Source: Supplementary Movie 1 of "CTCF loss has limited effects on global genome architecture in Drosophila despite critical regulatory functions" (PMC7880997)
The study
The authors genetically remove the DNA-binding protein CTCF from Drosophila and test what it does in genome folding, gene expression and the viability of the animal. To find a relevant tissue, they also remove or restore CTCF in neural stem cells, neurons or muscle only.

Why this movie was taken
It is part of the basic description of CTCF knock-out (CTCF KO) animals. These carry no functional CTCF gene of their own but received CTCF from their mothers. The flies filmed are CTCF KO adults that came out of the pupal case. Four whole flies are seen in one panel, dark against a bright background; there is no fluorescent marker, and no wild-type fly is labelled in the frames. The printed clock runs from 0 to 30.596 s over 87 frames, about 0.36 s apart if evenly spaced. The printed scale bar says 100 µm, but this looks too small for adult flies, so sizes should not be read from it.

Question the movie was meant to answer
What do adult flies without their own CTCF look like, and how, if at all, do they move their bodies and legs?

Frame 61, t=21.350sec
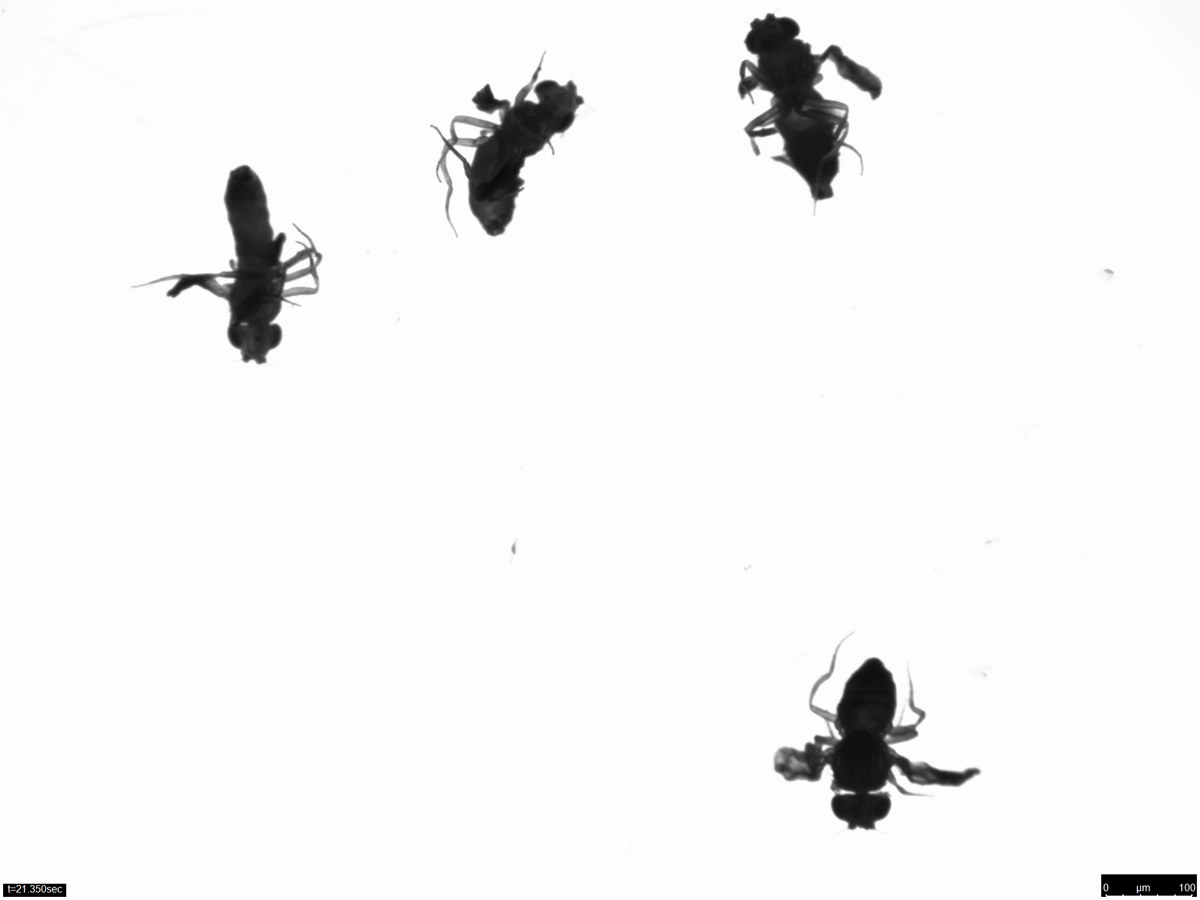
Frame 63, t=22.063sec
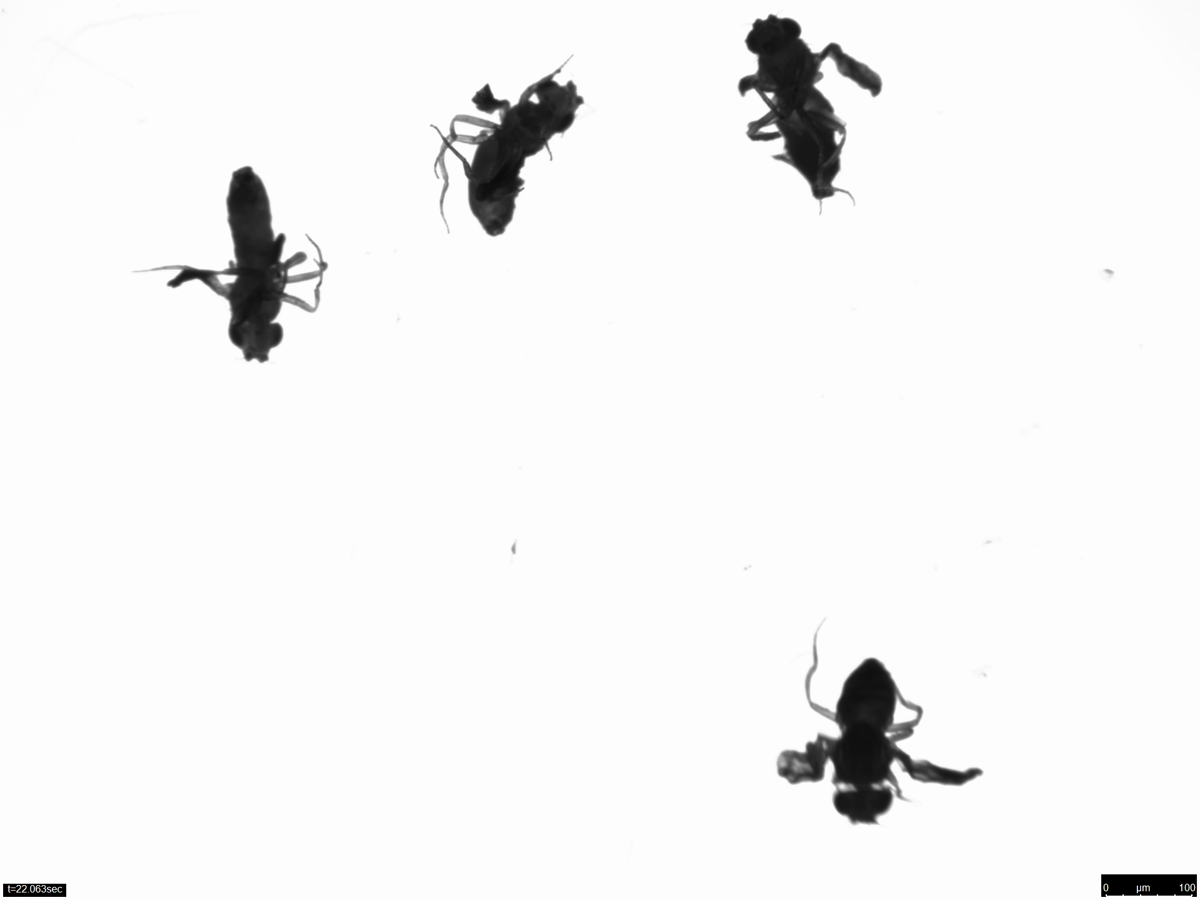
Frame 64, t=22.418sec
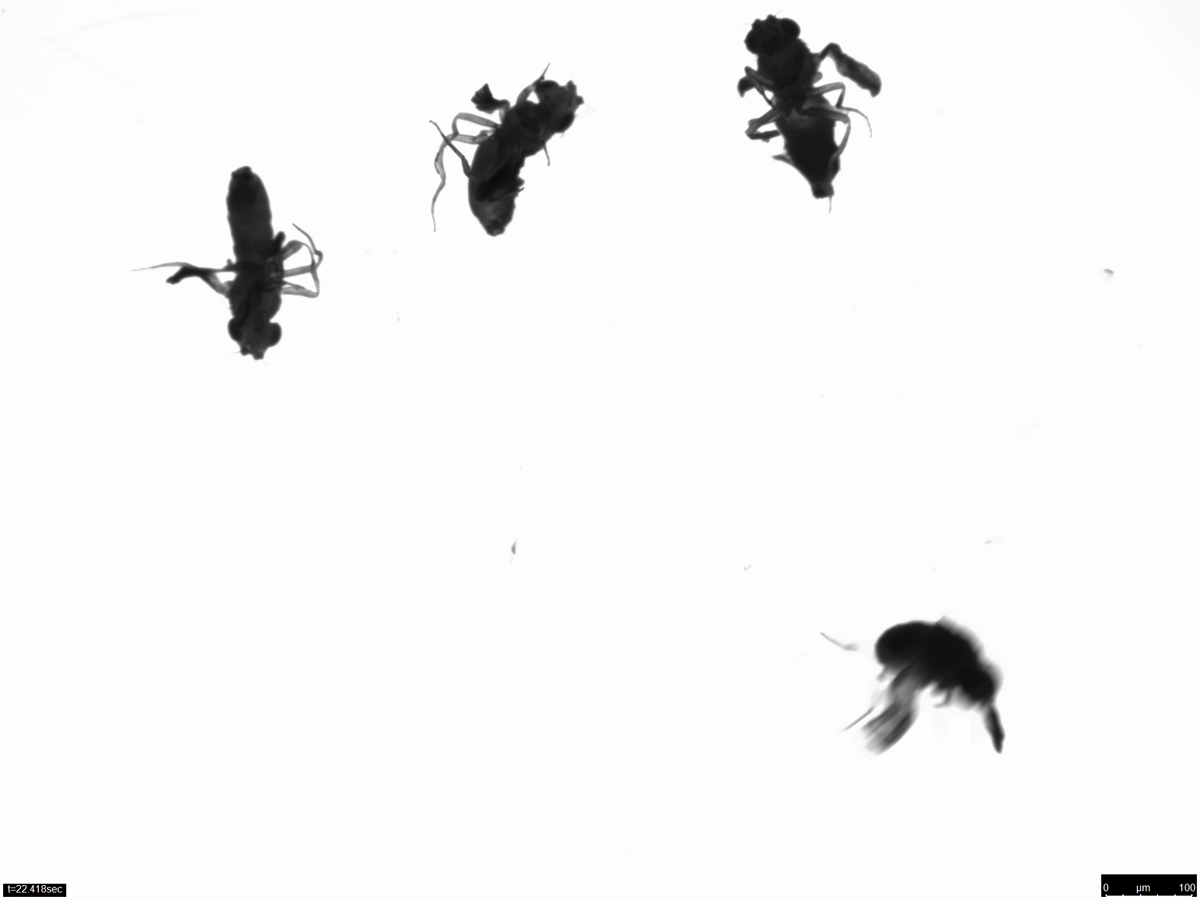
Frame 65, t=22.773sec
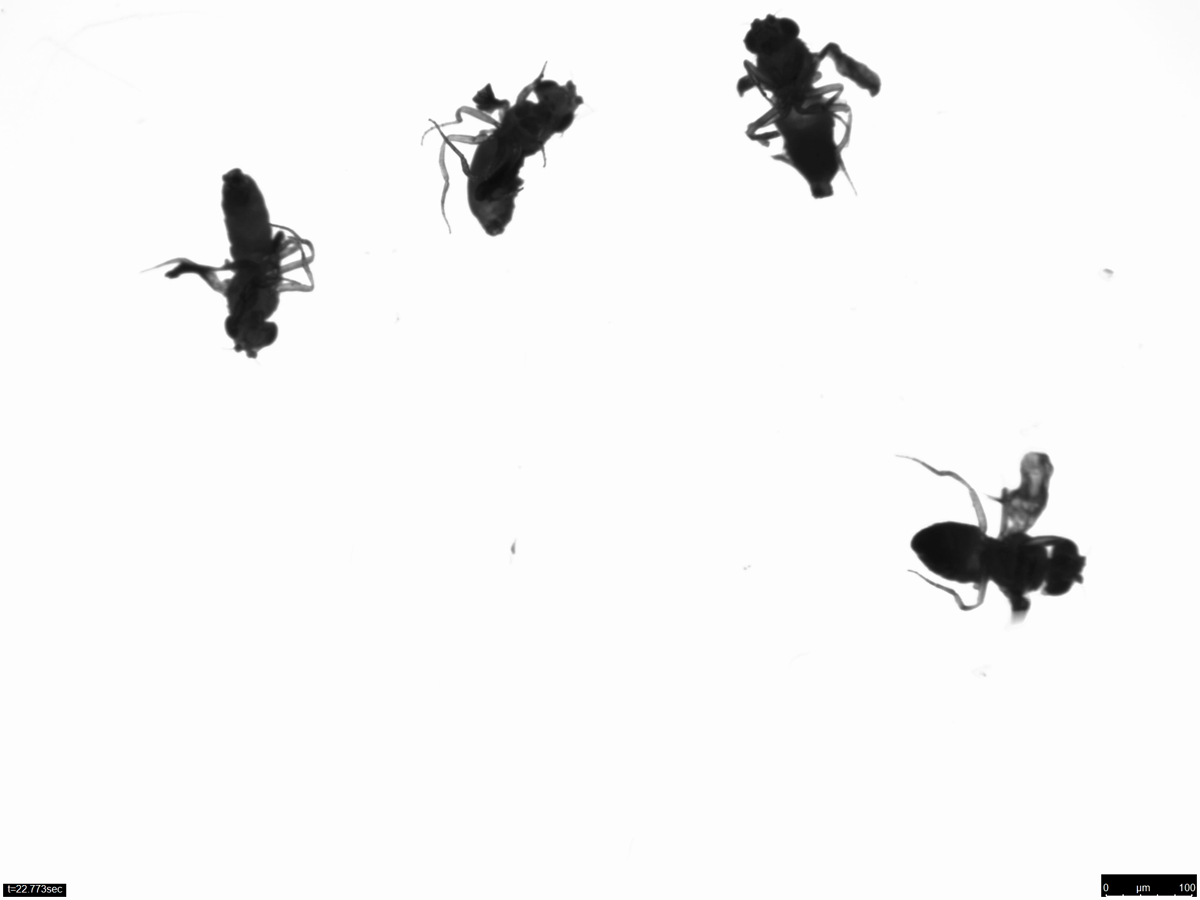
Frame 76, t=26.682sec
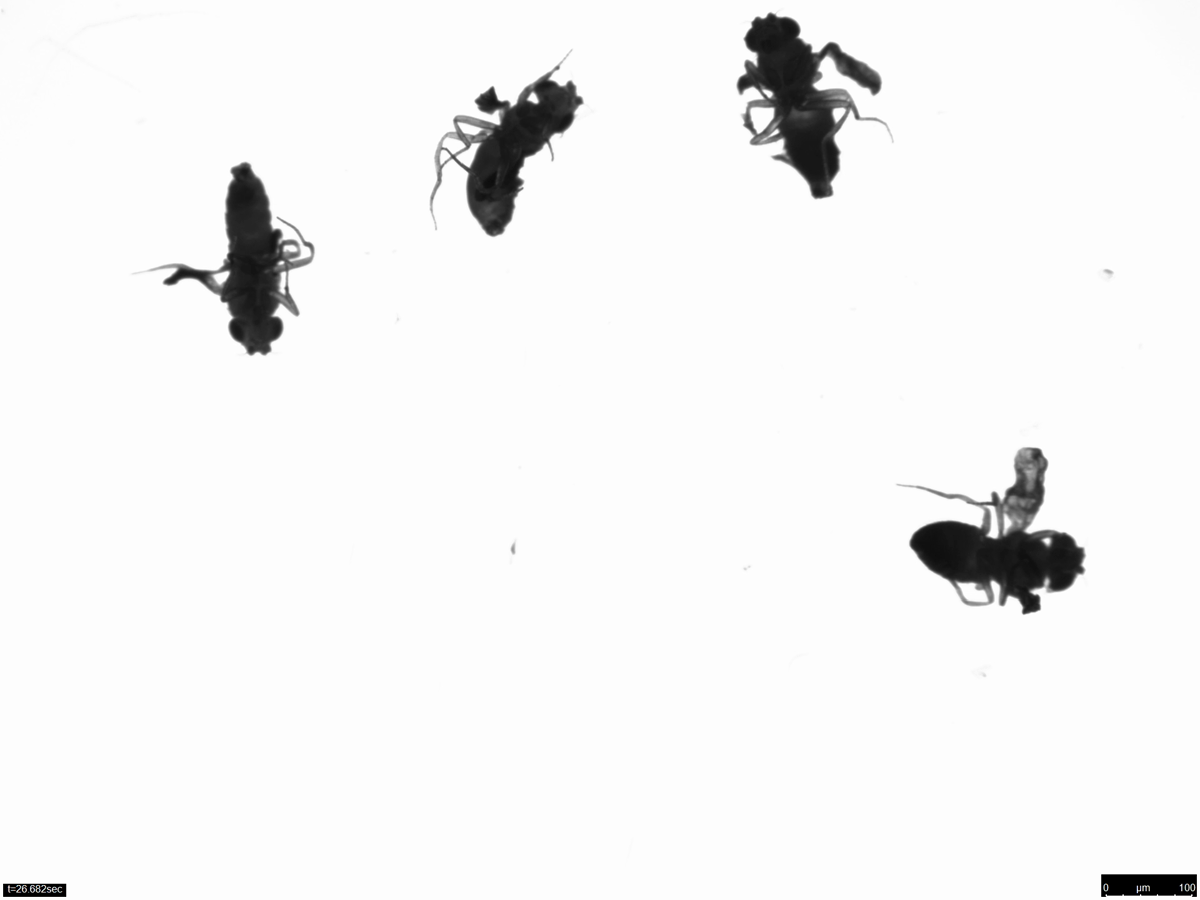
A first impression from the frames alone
A fly that does not walk produces an explosive throw and flip without a visible trigger. Seen in frames: at frame 63 the fly stands at its usual spot, at frame 64 it is blurred and in profile, and at frame 65 it lies on its back with its head swung round by about a quarter turn. Neighbours show no matching startle. Established knowledge: in normal flies the giant fibre pathway drives the jump muscle for fast take-off, separately from walking circuits. Inference: an escape-like output may be spared while stepping is lost, or may fire spontaneously. A tumble after rearing, a released sticky wing or an unseen local touch are alternatives.

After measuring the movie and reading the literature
Twitching mutant fly suddenly flips onto its back
One of four twitching flies without its own CTCF gene is thrown, once in 31 s, about one and a half body lengths and lands on its back within 0.7 s, but the film is too slow and the dish too unsteady to tell a spasm from an escape jump or a reaction to a disturbance.

What caused this throw cannot be tested in the movie: there is no high-speed film, no muscle recording, no wild-type fly, and only one event, in one of four CTCF knock-out flies, in 30.6 s.

The event itself is real. The lowest fly stands dorsal-up at frame 63, is caught in blurred profile at 64, and lies ventral-up at 65 with its axis turned by about 90 degrees. Its centre travels 231 px, about 1.4 body lengths, in two intervals of 0.36 s; its median step is 2.3 px and its next largest 34 px. The changed side of its pale crumpled wing shows inversion rather than a turn on the spot. It stays on its back for the remaining 8 s, moving its legs. Background specks hold their place at frames 63 and 64 and no frame is repeated, so this is not a splice or stage jump. The other three flies move 3.3 px or less at that moment, but they appear to lie on their back or side and could not have pushed off.

Two parts of the first reading need correction. The fly had drifted about 120 px in jerks before the throw. And the dish was not undisturbed: it was displaced at 29-30, turned at 54-56, and shifted half a pixel from 65. The last shift starts after the fly is already moving, and a chance coincidence has a probability of about 0.10. This fly's bursts are not tied to dish shifts overall (p = 0.63, low power), yet at frame 58 two flies jerk together, soon after the dish turned. A disturbance therefore remains a serious rival; taps on a vial make flies jump.

The simplest reading is a strong jerk in a fly that jerks throughout, followed by a tumble that its unexpanded wings cannot control. Five smaller groups of sudden steps precede it, and no slow rearing is seen. An escape jump would look similar at this frame rate, because the single blurred frame does not show which legs extended. The proposed split, escape kept while stepping is lost, is neither shown nor excluded, and I rate it unlikely.

Neither of the two other movies, both of other genotypes, shows a clean match.

The source paper already says that hatched CTCF KO adults have 'spasmatic movements' and cites this movie. Fig. 1 plots survival, not behaviour, and the supplements add only captions for the movies. Spontaneous jerks and convulsions are well described in other mutants. What is left as new is one extreme example of a reported phenotype, of low interest until it is repeated on an undisturbed plate.

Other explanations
1. Outside disturbance such as handling, tap or air movement (about 25%). For: dish moved or turned at 29-30 and 54-56; 0.5 px shift at 65-68; joint jerk of two flies at 58; tapping a vial is an established jump trigger. Against: specks in place at 64 when the fly was already moving; the other flies moved 0.0-3.3 px at 63-66; burst timing in this fly is not tied to dish shifts (2 of 3 shifts have a burst starting within 4 frames, circular-shift p = 0.63); a speck shift in Movie 2 at frames 25-29 had no frame-difference jump. The chance that the throw falls within one frame of a shift by accident is about 0.10, so the coincidence is not decisive. Landing shaking the dish seems unlikely for a fly of about 1 mg (inference); a codec effect is not fully excluded.
2. Escape-type jump through giant fibre and jump muscle, spontaneous (about 12%). For: abrupt, no preparation seen. Against: leg extension not resolved in one blurred frame; only 1.4 body lengths; no test of either escape or walking circuits, so 'escape spared, stepping lost' is unsupported.
3. Passive topple or release of a stuck leg or wing (about 10%). For: crumpled, unexpanded wings. Against: 231 px of travel with motion blur, more than rolling over in place.
4. Splice or stage jump as the whole explanation: excluded (specks fixed at 64; given clock times even).
The remaining 3% is left for causes not listed.

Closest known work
Nearest: PMC7880997 (opened by keyword): same movie and genotype, spasmatic movements reported; left as new is only the description of one throw and inversion.
PMC6116963 (opened by keyword): same KO; adults hatch and die shortly after, homeotic defects; no jumping in the passages returned.
PMC12757802 (opened by keyword): Shudderer sodium-channel mutants with sporadic leg jerks and spontaneous convulsions; same broad class, different gene, events counted against controls.
PMC2660433 (opened by keyword): vial taps or photoactivation of acj6 neurons evoke jumps; different genotype; shows a tap is enough.
PMC8805199 and PMC12707685 (abstract openings only): motor circuits, including escape, differ in vulnerability with age; not CTCF.

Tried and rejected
Splice, duplicate frame, brightness change and stage jump as the cause of the apparent throw: rejected. Common response of the other flies at the throw: none seen. Rearing precursor: none. Leg extension in enlarged frame 64: legs not identifiable, inconclusive. Speck test for touch: nothing at 64, about 0.5 px from 65; the same measure finds the known shift at 29-30 and the turn at 54. Are this fly's bursts tied to dish shifts? p = 0.63, three shifts only, so low power. Search of Movies 2 and 3 for throws: no clean match, but fast walkers in Movie 3 swamp the change measure. Speck tracks there were often spoiled by passing flies, so whether a landing shakes the dish is unsettled. Eight literature searches, titles and abstracts of open papers only, showed no report of jumping in CTCF mutants.

